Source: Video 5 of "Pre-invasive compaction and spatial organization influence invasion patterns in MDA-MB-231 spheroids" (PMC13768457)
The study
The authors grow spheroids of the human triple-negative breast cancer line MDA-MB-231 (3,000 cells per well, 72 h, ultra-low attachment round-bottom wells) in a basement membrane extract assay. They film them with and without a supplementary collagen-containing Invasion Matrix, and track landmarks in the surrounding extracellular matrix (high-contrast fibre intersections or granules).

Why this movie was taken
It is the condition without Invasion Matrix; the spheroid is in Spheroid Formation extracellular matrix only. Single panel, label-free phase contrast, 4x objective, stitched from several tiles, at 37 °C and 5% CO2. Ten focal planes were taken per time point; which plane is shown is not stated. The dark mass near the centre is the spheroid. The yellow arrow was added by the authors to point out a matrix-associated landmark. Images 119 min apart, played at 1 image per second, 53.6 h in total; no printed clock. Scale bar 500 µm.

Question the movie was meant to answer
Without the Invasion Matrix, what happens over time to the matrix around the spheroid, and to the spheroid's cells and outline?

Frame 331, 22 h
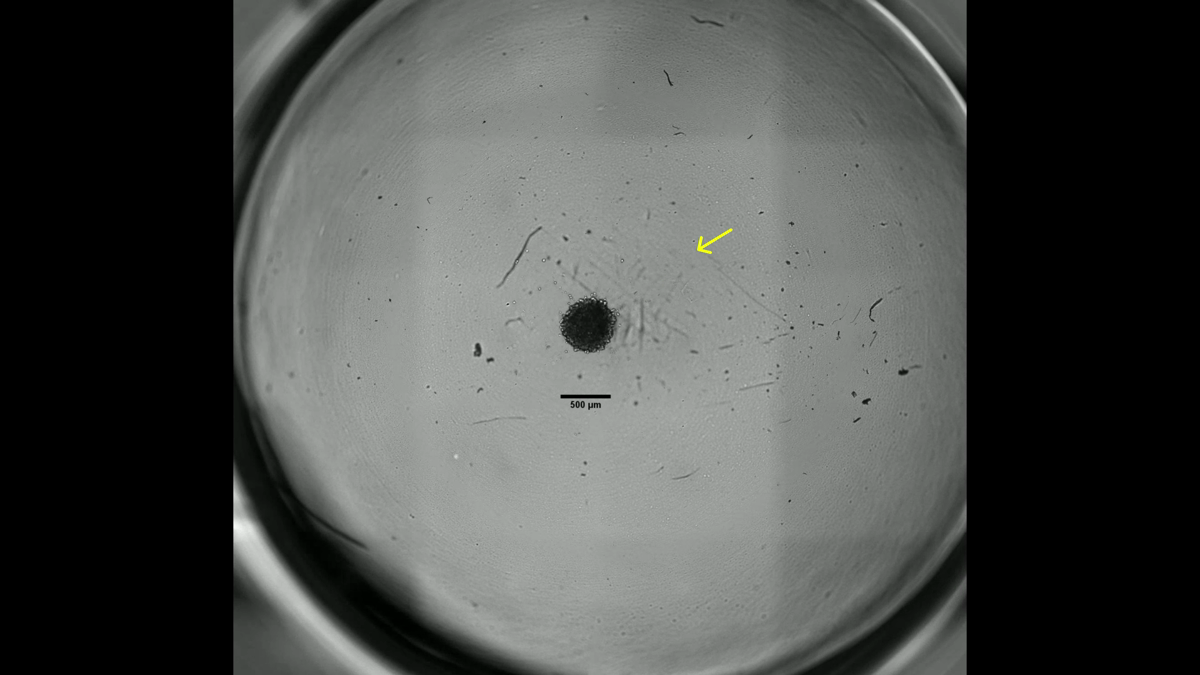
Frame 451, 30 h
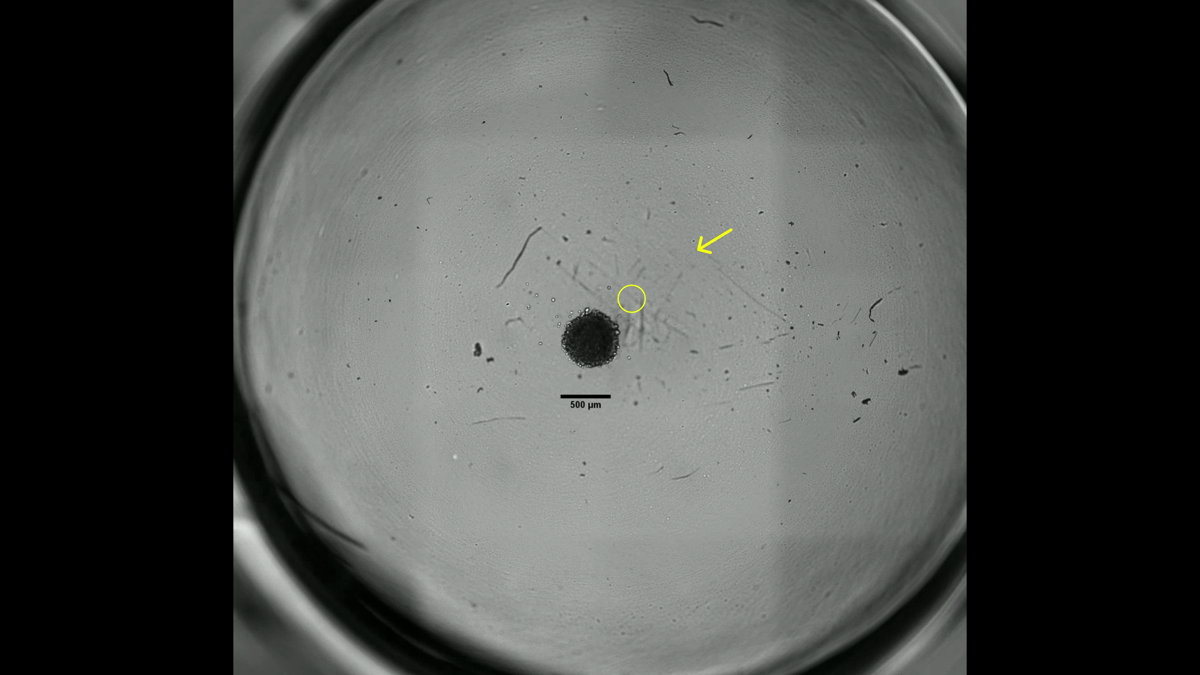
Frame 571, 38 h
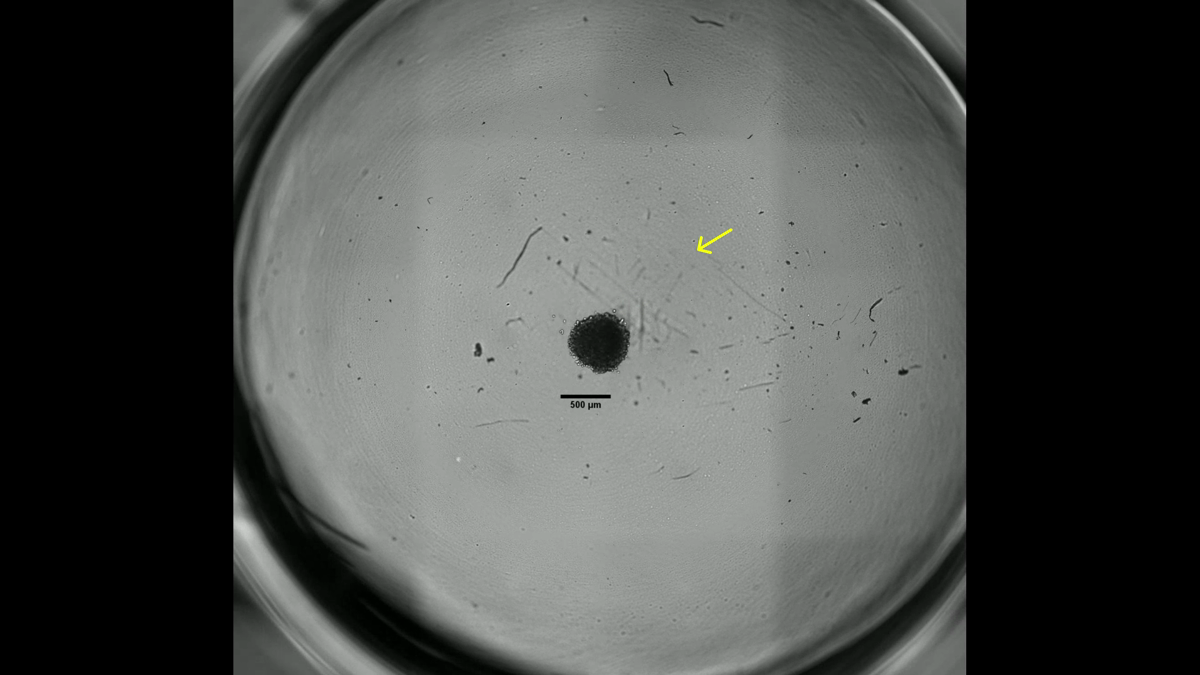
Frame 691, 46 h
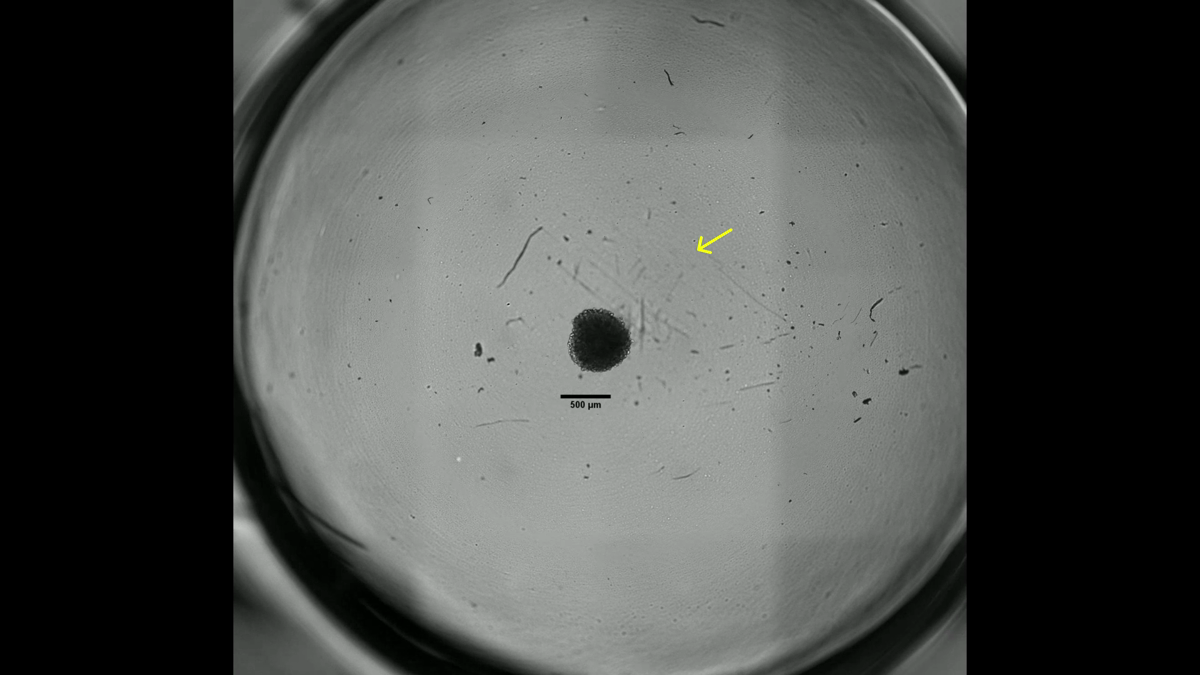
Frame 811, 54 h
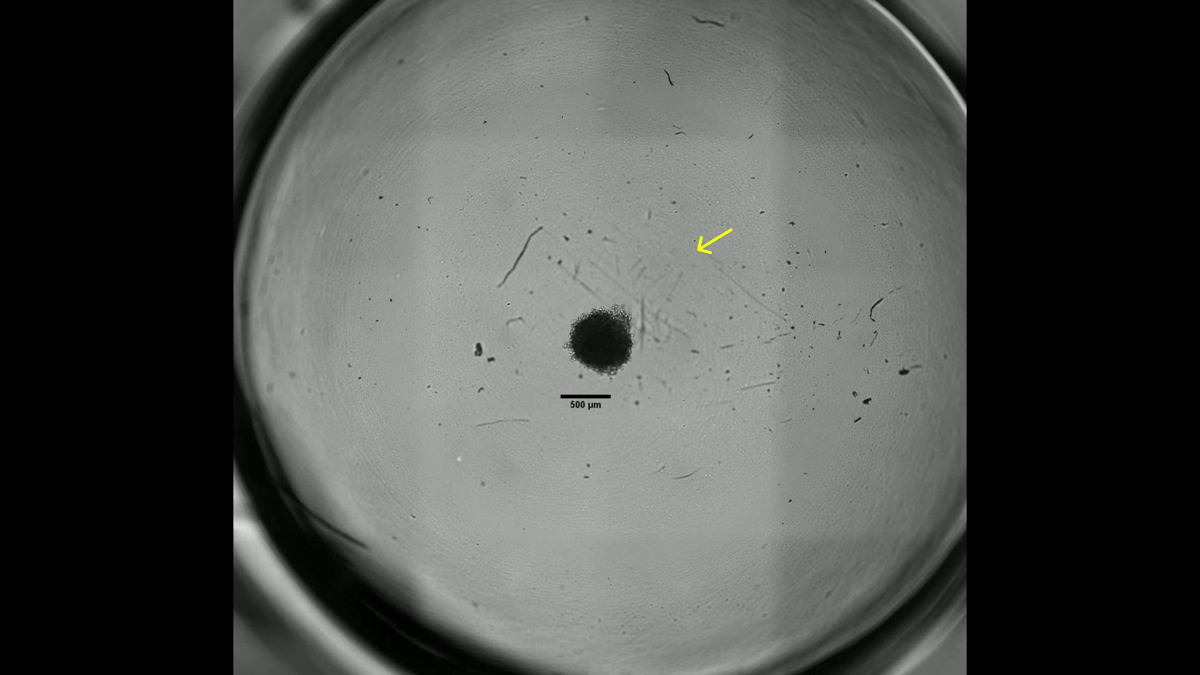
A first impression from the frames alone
A far-field body drifts past the spheroid instead of converging on it. Seen: from about 22 h a blurred grey body can be followed beside a bright speck, and by 54 h it has shifted by very roughly 0.2 mm relative to that speck, mainly sideways to or slightly away from the spheroid. Its distance to the spheroid changes little. Many small dark specks in the same region stay put throughout. My notes described convergence from several sides and did not mention this exception. Inference: it may lie at another depth, float above the gel, or sit outside the zone the spheroid or the well slope can move. It also counts against every loose object simply rolling to the well centre. It could be a live wandering cell, but its blur prevents identification.

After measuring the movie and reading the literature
One speck drifts sideways while most converge
In one well where 28 of 30 clear tracks of far-off loose specks run towards the tumour spheroid, one speck sits still for 18 hours, jumps sideways about a third of a millimetre, rests 16 hours and then creeps slightly away; what it is and why it moves could not be tested.

What could not be tested comes first: the body's depth, whether it is alive, and fluid or plate motion. The cause is therefore inferred, and the case is one body in one well.

The observation holds, with a longer history than first seen. After local registration on fixed debris, a dark speck about 25 µm wide sits still from 0 to 18 h, 1.66 mm from the spheroid. It then moves about 330 µm within 4 h, 255 µm of that in one 2 h interval, rests 16 h, steps 79 µm at 38-40 h and creeps to the end. From 22 to 54 h the net shift is 0.19 mm, as reported. Over the film it is 522 µm, of which 507 µm is tangential and about 0.1 mm outward. The starting site empties as it leaves, so one object is likely; the link over one interval is inferred.

It is an exception. Of 32 tracks starting at least 0.7 mm out, 28 run inward; of the four others two are artefact or noise, leaving 28 of 30. Only this body and one other track fail to converge under all four detection settings, and that other speck came inward earlier. Distance alone does not explain it: four inward tracks begin at 1.7-2.3 mm.

The simplest reading is a loose particle or dead cell outside the pulled material. Stop-and-go motion supports it, and another speck also stepped at 38-40 h. Against it, the nearest loose specks did not share the large 20-22 h step, and the late creep comes with a body that broadens to 35 µm and darkens 2.8-fold while a control does not change. A live cell or a change of depth could do that. Gel recoil is not excluded, though the spheroid's own return came later.

The reader argued that this counts against every loose object rolling to the well centre. For this object that is right: it moves away from the centre estimated from ring texture, an estimate good to some 25 px whose control recovered only part of a vertical shift. For the 28 inward tracks, downhill motion and matrix pull predict the same direction, so neither is excluded here.

The paper describes centripetal landmarks only; its Fig 5 image could not be opened. No second movie without Invasion Matrix exists to test repetition. The nearest opened work reads spheroid pull from inward-moving markers in collagen (PMC4896628). This is an ordinary caution about choosing landmarks.

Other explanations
1) Live cell or small cluster wandering (about 25%). For: two-lobed look at 26-38 h, second spot at 42-44 h, darkness up 2.8-fold, late speed 6-14 µm/h within what crawling cells do (established knowledge). Against: 18 h and 16 h near-immobile, a >=128 µm/h step, low-attachment surface, no protrusion visible at 10 µm/px.
2) Rolling down the round bottom (about 5%). Ring texture in the plate puts the centre near (598,336), under the spheroid, and the body moves away from it. Weakness: half-image estimates range x 586-622, y 328-357, and the known-shift control recovered +40 px in x as +40 but +25 px in y as only +15. Because the two centres nearly coincide, 'towards the spheroid' and 'downhill' cannot be separated for the 28 inward tracks.
3) Gel recoil (about 10%). For: the spheroid drifts up about 170 µm by 22 h then back, and the body's step has the same image direction as that return. Against: the largest return step is at 24-28 h, later than the body's; nearest lower-half specks did not step with it. Loaded gel near the body has no markers, so not excluded.
4) Two objects confused, or a stitching/focus artefact (about 5%). Jitter is <=5 px and removed; the start site empties as the new position fills.
5) Out of reach of the inward field: not simply distance. Four of the 28 inward tracks begin at 1.7-2.3 mm, one of them in the lower half (588,506). Another depth, as the reader proposed, remains untested.

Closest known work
PMC13768457 (source, opened): same well; reports inward landmark motion only; the exception is what is left. PMC4896628 (opened, passages), nearest other paper: CT26 spheroids in collagen; brightfield texture and beads move towards the spheroid, outward pushing only close to its surface, and the spheroid moves away from a cut in the gel. Same: inward pull read from passive markers. Differs: collagen, another line; passages read mention no lone tangential far-field particle. PMC7192581 (not opened, abstract): force method assuming spherical symmetry. Searches on debris, distant cells and well convection gave nothing closer. Left as new: one unexplained exception in one well.

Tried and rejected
Whole-well registration (missed lower-left tile jitter). Stitch jitter, focus change and mistaken identity checked with fixed specks and start-site emptying. Apparent non-converging track at (407,414): tile-edge artefact, lost at stricter settings. Off-radial tracks within 700 µm: not counted, many look like linking errors in the crowded zone. Downhill rolling and recoil tested as above. My first draft said 'four-fifths tangential' (it is 507 of 522 µm) and that neighbours never share its steps (true at 18-22 h, not at 38-40 h); both corrected.

